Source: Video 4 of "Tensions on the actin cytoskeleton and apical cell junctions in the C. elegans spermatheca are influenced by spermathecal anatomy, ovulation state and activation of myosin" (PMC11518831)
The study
The authors use a femtosecond laser to cut basal actin fibers or apical cell junctions in the spermatheca, the contractile tube of the adult hermaphrodite where oocytes are fertilized. They film what follows and compare control animals with animals depleted by RNAi of regulators of contractility.

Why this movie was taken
It is one of two example movies (S3, S4) of cuts to apical junctions, made parallel or perpendicular to the long axis of the spermatheca. The animal expresses AJM-1::GFP (green), which marks the apical junctions on the inner, lumen-facing side of the cells. The file has no caption. From the order of the figure panels this is probably the perpendicular cut, in a control RNAi animal, but neither is stated. Single panel, one colour, 31 frames. The paper tracked cuts for up to 30 s; the frame interval is not given, and no clock or scale bar is visible in the first and last frames.

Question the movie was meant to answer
How does a labelled apical junction behave after it is cut, and over what time?

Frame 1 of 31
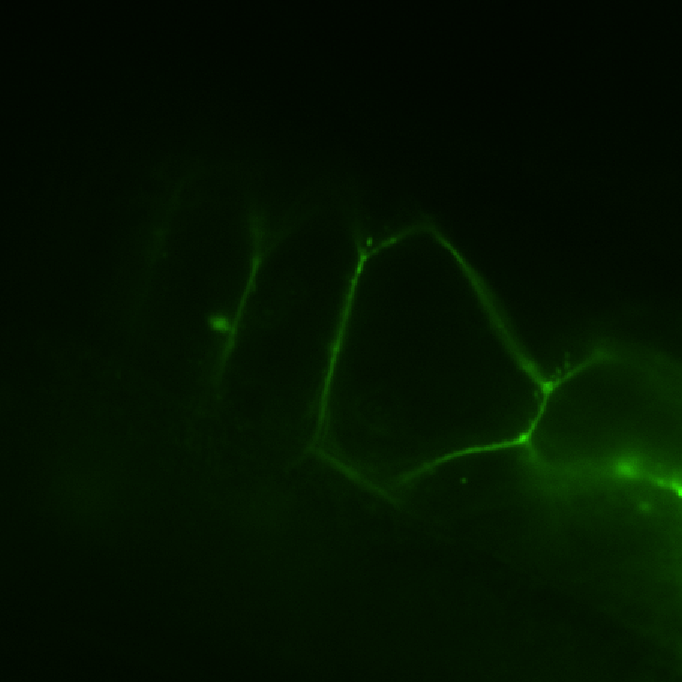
The spermatheca is a tube made of a single layer of myoepithelial cells. It stretches when an oocyte enters, then contracts to push the fertilized egg into the uterus. From other work, actomyosin bundles on the basal side supply much of that contraction, while apical junctions hold the cells together around the lumen and pass tension between them. AJM-1 belongs to the DLG-1/AJM-1 junctional complex, so it shows where cells join but not the actin or myosin pulling on them. Cutting a junction tests whether it is under tension: if it is, the severed ends should spring apart, with early speed reflecting tension relative to viscous drag.

Here the junctional network looks intact. One large cell is outlined by a polygonal belt with AJM-1 concentrated at some of the corners where neighbours meet, and I see no clear break. Most of its borders run nearly straight, which fits an epithelium that is taut, perhaps stretched by an oocyte or embryo, though neither is visible. One border bows gently, so tension may not be uniform, or the border may follow the curve of the tube. Neighbouring borders blur and fade as the wall curves out of focus, so those faint stretches are not evidence of missing junctions.

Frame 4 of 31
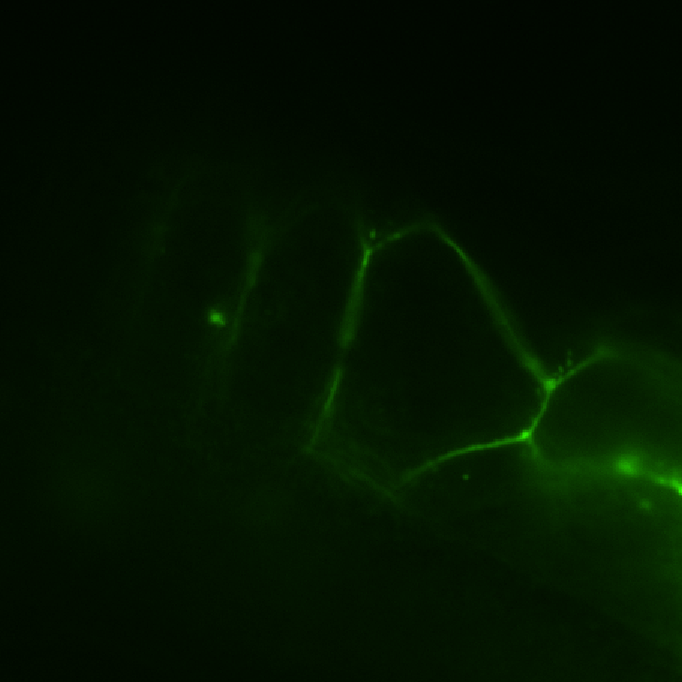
The large cell's junctional belt has now been broken, most likely by the laser, and its borders slacken as the load is let go. One of its long, straight borders first broadens and bows toward the large cell while still unbroken, then a frame later shows a short gap, about a tenth of the border's length. Roughly a third of the AJM-1 signal still spans this gap, so the cut may be incomplete or partly bleached.

Allowing for a small drift of the network, the corner at one end of the cut border shifts away from the gap while the opposite corner barely moves, and the two end up about 4% farther apart. Bleaching of AJM-1::GFP alone could make a gap but would not move a corner, so the border was probably under tension.

The disturbance is not confined to the cut. Beyond the corner that stays put, the adjoining border turns from one crisp line into a band about twice as wide, made of several fine strands, and the bowed border begins to straighten. In other work the AJM-1-containing junction spans much of the lateral side of spermathecal cells [PMC5148669], so the label is a ribbon that looks thin only edge-on. A slack ribbon that leans or wrinkles would give this fan. A neighbouring cell's border also softens, so some tilt of the whole wall probably contributes.

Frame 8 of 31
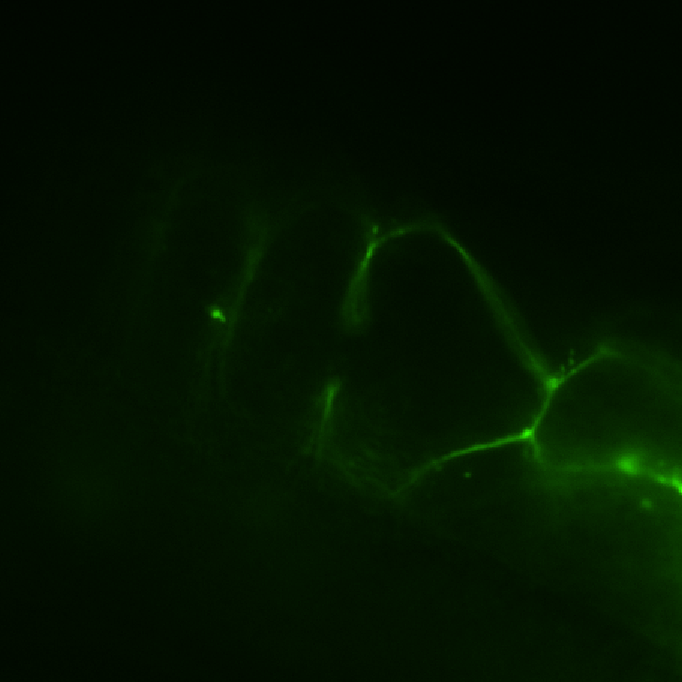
The cut junction now springs open, which is the clearest sign so far that it carried tension. The narrow gap stays almost unchanged for several frames, with faint AJM-1 still spanning it, then abruptly widens about two- to threefold in the single step to the current frame, and the signal across it falls nearly to background. So the first break was probably partial, with some load still carried across it, and the main mechanical failure comes only now. In other work, cadherin-based adherens junctions lie apical to the AJM-1 layer [PMC5148669] and could have held briefly. A second laser exposure or delayed tearing could each explain the delay.

Both stumps retract. One becomes broad and blunt, with a hint of two edges, perhaps because the apposed membranes part or the slack end folds or turns face-on. The other stays narrower and swings to a steeper angle. The corner above the blunt stump shifts farther from the gap and its adjoining border arches more, fitting a local rebalancing of forces. The long opposite border starts to widen without losing AJM-1, as a ribbon leaning over would, so the cell's far side also responds, although the belt there stays connected. AJM-1 cannot show whether actomyosin or passive stretch supplied the pull.

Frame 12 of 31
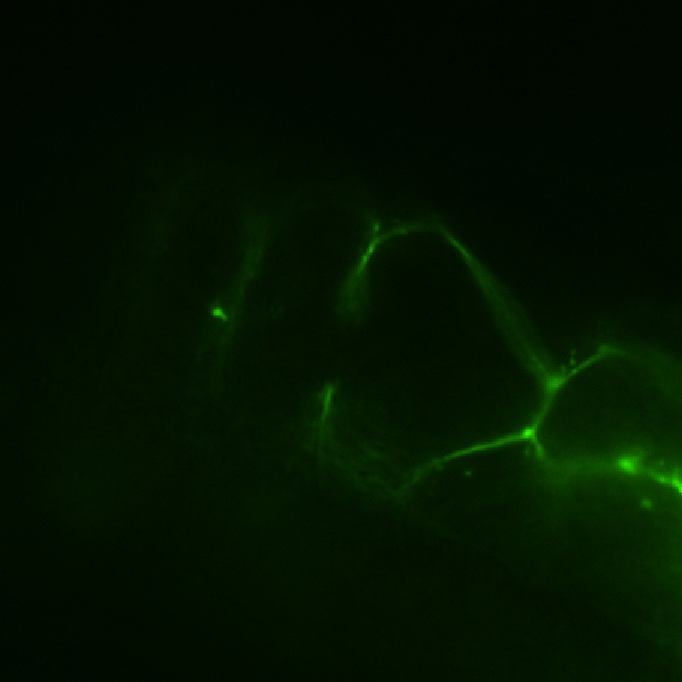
The recoil has slowed but is not over. After the sudden opening, the severed ends move apart by roughly a further quarter to two-fifths of the gap's width, mostly in the first two of these four frames. A fast jump followed by slower creep is what a viscoelastic junction would do: part of the stored tension is released at once, then drag and the still-intact neighbouring attachments take up the remaining load.

Most of the creep is on the side of the blunt stump. Its corner shifts a little farther from the gap, its crisp AJM-1 line shortens toward that corner, and its free end spreads into a faint smear whose edge draws back. Probably the slack junction is folding or tilting, though AJM-1 disassembly is possible, and the fading tip adds to the apparent widening. The other stump stays narrow and shifts slightly sideways.

The corners on the far side hold their positions relative to one another, so the belt has not collapsed. The long opposite border keeps broadening while its total AJM-1 stays about constant, so its ribbon is probably leaning over as the load shifts, rather than breaking or losing protein. No AJM-1 bridges the gap, so I see no resealing yet.

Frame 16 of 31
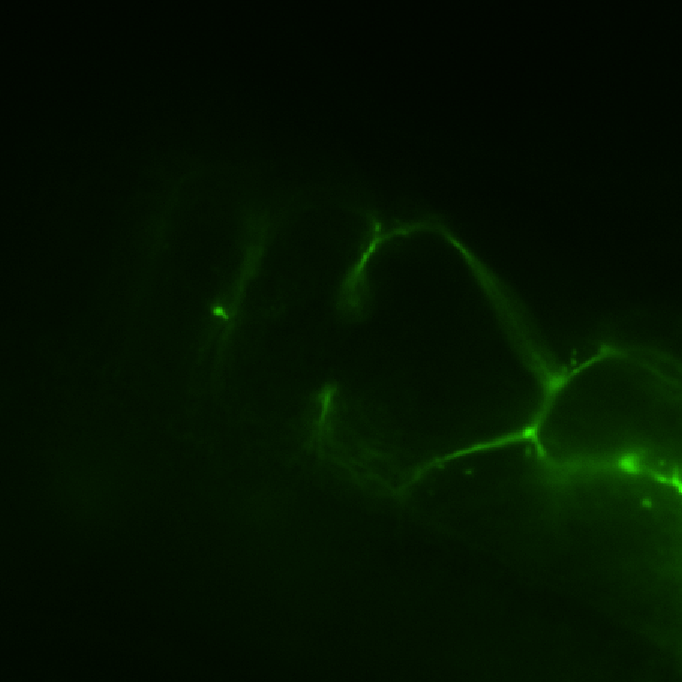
The cut junction is still creeping open, but much more slowly. The gap widens by only about a tenth over these four frames, well below the previous interval. Nearly all of that comes from the blunt stump, whose AJM-1 keeps drawing in and fading toward its corner; the narrower stump's end stays in place. The recoil therefore looks like a fast release with a long, decaying tail, as expected while the tension freed by the cut is being passed to the cell's remaining junctions, its cortex and its attachments to neighbours. A slowing gap does not mean tension is gone: the intact borders may still carry it, and AJM-1 cannot report that.

The narrower stump's tip becomes softer and broader, probably through a tilt or slackening of the junction rather than further retraction. The intact corners hold, and the long opposite border has almost stopped broadening and neither splits nor breaks. No AJM-1 signal crosses the gap and the stumps do not approach each other, so neither resealing nor active closure is visible yet.

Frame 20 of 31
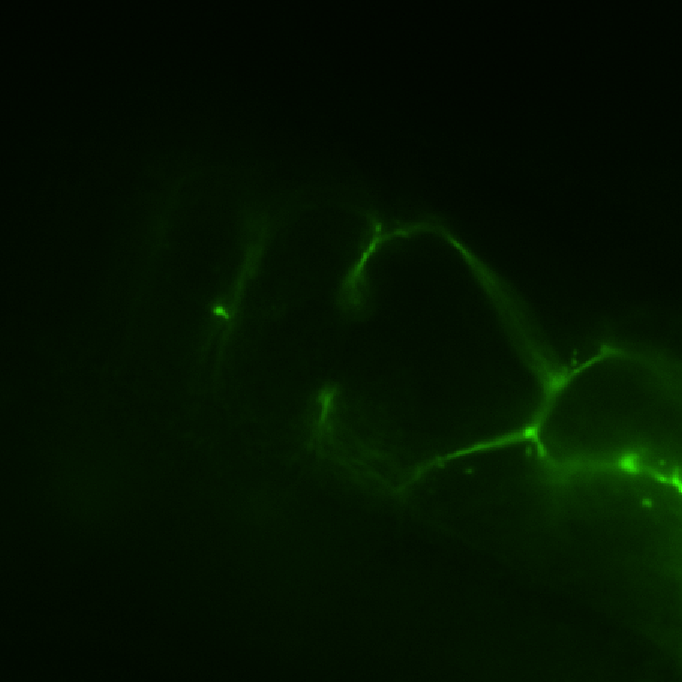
The severed junction is close to a standstill: the gap widens by only around 5% over these four frames, again through the blunt stump, while the intact corners keep their places. The remaining junctions, the cortex and neighbouring cells now hold nearly all the load the cut border gave up. The decaying creep does not say what kind of force they balance, because passive elastic stretch and steady actomyosin pull opposed by elastic resistance would both settle this way. A closing contractile ring should bring the stumps together, and that is not seen.

The narrower stump's tip keeps spreading sideways and begins to look forked, as if the membranes of the two cells it joined were parting or the slack ribbon were turning at its end. No AJM-1 rebuilds across the gap, so the junction has not resealed. A neighbouring cell's border, beyond the far corners, blurs where two faint edges were resolved before; its corner stays put, so that part of the wall is probably slipping out of focus rather than losing its junction.

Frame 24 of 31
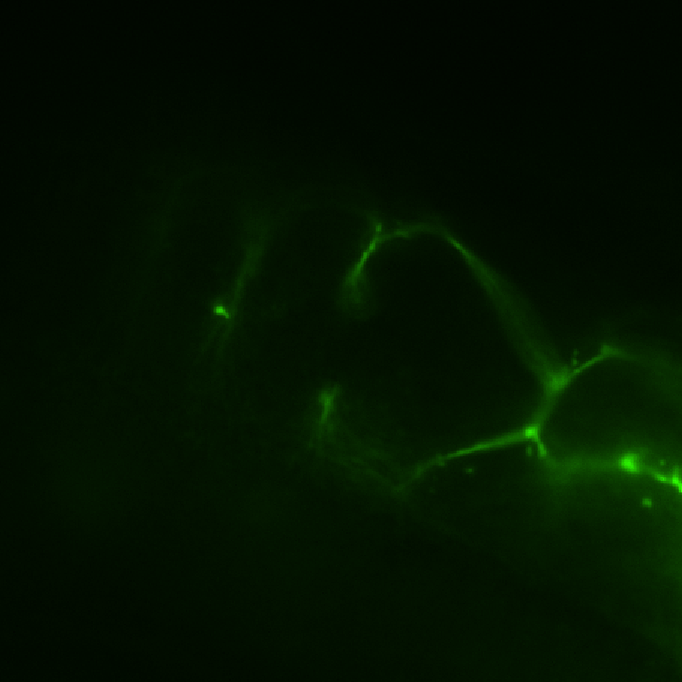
The cut junction has almost settled: the gap grows by no more than about 4% over these four frames, close to the limit of what can be resolved, and the intact corners hold their positions. The narrower stump's tip is now clearly forked into two short arms, which fits the two cells' membranes parting there, although a twisted end of the junctional ribbon could look the same.

The stillness also suggests the cut has not set off a contraction of the wall. In other work, calcium signals drive spermathecal contraction [PMC3650001], and wounding raises calcium in many epithelia, so a response would be plausible. A strong contraction should draw the corners together or newly buckle the borders, and neither happens in this part of the tube. Calcium is not reported here, and immobilization could mask a response. AJM-1 still does not bridge the gap, so the junction shows no repair yet, and rebuilding it probably takes longer than the time filmed so far.

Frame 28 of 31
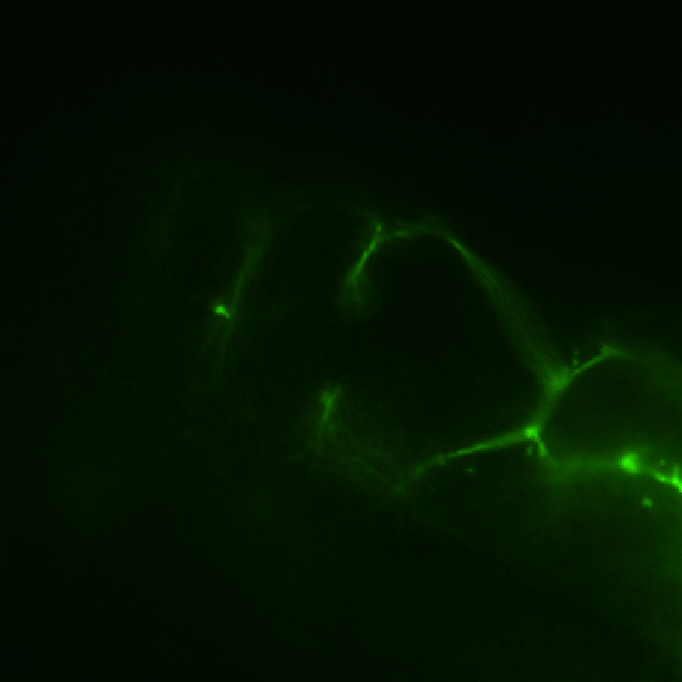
The cut junction shows no clear change: both stumps, the gap and the intact corners hold their positions over these four frames, so the mechanical response appears to be over on this movie's timescale. The fork at the narrower stump's tip goes no further, which argues against the two cells' membranes continuing to peel apart there.

The damage also stays confined. AJM-1 does not visibly retreat from either stump toward its corner, and the neighbouring borders and corners keep their AJM-1, so the junction is neither unzipping nor disassembling from its broken ends. Probably the adhesions left on either side, along with the basal attachments, now share the load below what would tear them further. AJM-1 may also be too firmly anchored in its complex to spread into the gap this quickly, which would fit the continued lack of resealing, though this movie does not measure its turnover.

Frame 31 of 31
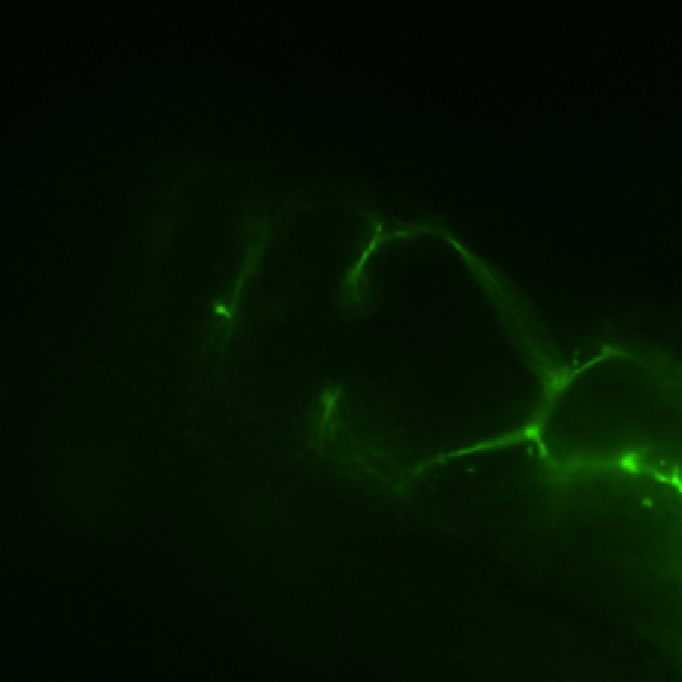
The cut junction ends the movie still open and mechanically settled: both stumps, the gap and the intact corners keep their positions over these last frames, and no AJM-1 bridges the break.

Over the whole movie, the border first broke only narrowly, with some AJM-1 still spanning the gap, then sprang open within one frame step, and afterwards crept wider at an ever slower rate, holding still for only about the last quarter of the recording. By the end the gap is about two-fifths of the original border's length. That sequence fits a junction that was under tension and recoiled viscoelastically until the surrounding tissue balanced the load. The standstill does not separate passive elastic stretch from steady actomyosin pull opposed by elastic resistance. Telling these apart needs the comparison with animals depleted of contractility regulators. Resealing, if it happens, takes longer than this movie, and without a known frame interval I cannot turn the recoil into a speed.

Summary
The spermatheca is a tube of contractile cells that stretches around an oocyte and then squeezes the fertilized egg onward. Basal actomyosin supplies much of that force, as known from other work, while apical junctions hold the cells together around the lumen. Here AJM-1::GFP outlines one large cell whose junctional belt is intact at frame 1. At frame 3 one long, straight border broadens, and by frame 4 it has a narrow gap, still spanned by faint AJM-1, that hardly changes for several frames. At frame 8 it springs open in a single frame step: both stumps retract, and the corner above the blunt stump shifts farther from the gap. The ends keep creeping apart ever more slowly, clearly to frame 16 and slightly to about frame 24, then hold to frame 31. The rest of the belt stays connected but slackens: one adjoining border fans into fine strands at frame 4, and the long opposite border roughly doubles in width without losing AJM-1 signal. The junction probably carried tension, and the surrounding tissue then took up the load. No AJM-1 bridges the gap after frame 8, and no contraction appears.

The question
This movie answers the question partly. The cut junction opens abruptly, creeps with a decaying tail, stops and remains open. The jump to frame 8 accounts for about half of the final gap, which reaches about two-fifths of the border's original length. Because a corner moves as well as the stumps, bleaching alone cannot explain the gap, so recoil under tension is the best reading. The time course is known only in frames, since the interval is missing. The companion junction cut (Movie S3) shows the same fast opening and slow tail, but opens wide at once, at frame 4. One animal per movie, with unconfirmed cut direction and RNAi, cannot show direction dependence or whether actomyosin provides the pull.

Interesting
First, the junction fails in two stages, a narrow gap with about a third of its AJM-1 signal left, then sudden opening at frame 8. Movie S3 has no second step, so the delay is not a fixed part of the filming. Remaining adhesions, such as the more apical cadherin complex [PMC5148669], may have held briefly, or the laser may have fired again. The delay is clear and its cause is uncertain. Logged laser pulses with two-colour AJM-1 and HMR-1 imaging would tell.

Second, the stumps differ: one ends in a broad smear, the other stays narrow until about frame 12 and then forks at its tip by frame 24. The two cells' membranes may be parting, or a slack junctional ribbon may be turning. I am confident of the difference and unsure of the cause; membrane markers and fast z-stacks would help.

Third, borders far from the cut respond. The bowed border loses about half its bow between frames 1 and 7, before the main opening, while the opposite border widens. Straightening could mean it takes up load and widening that its ribbon leans over, though tilt of the whole wall could mimic both. Confidence in the changes is good and in the cause low. Three-dimensional tracking or a second cut there could test it.

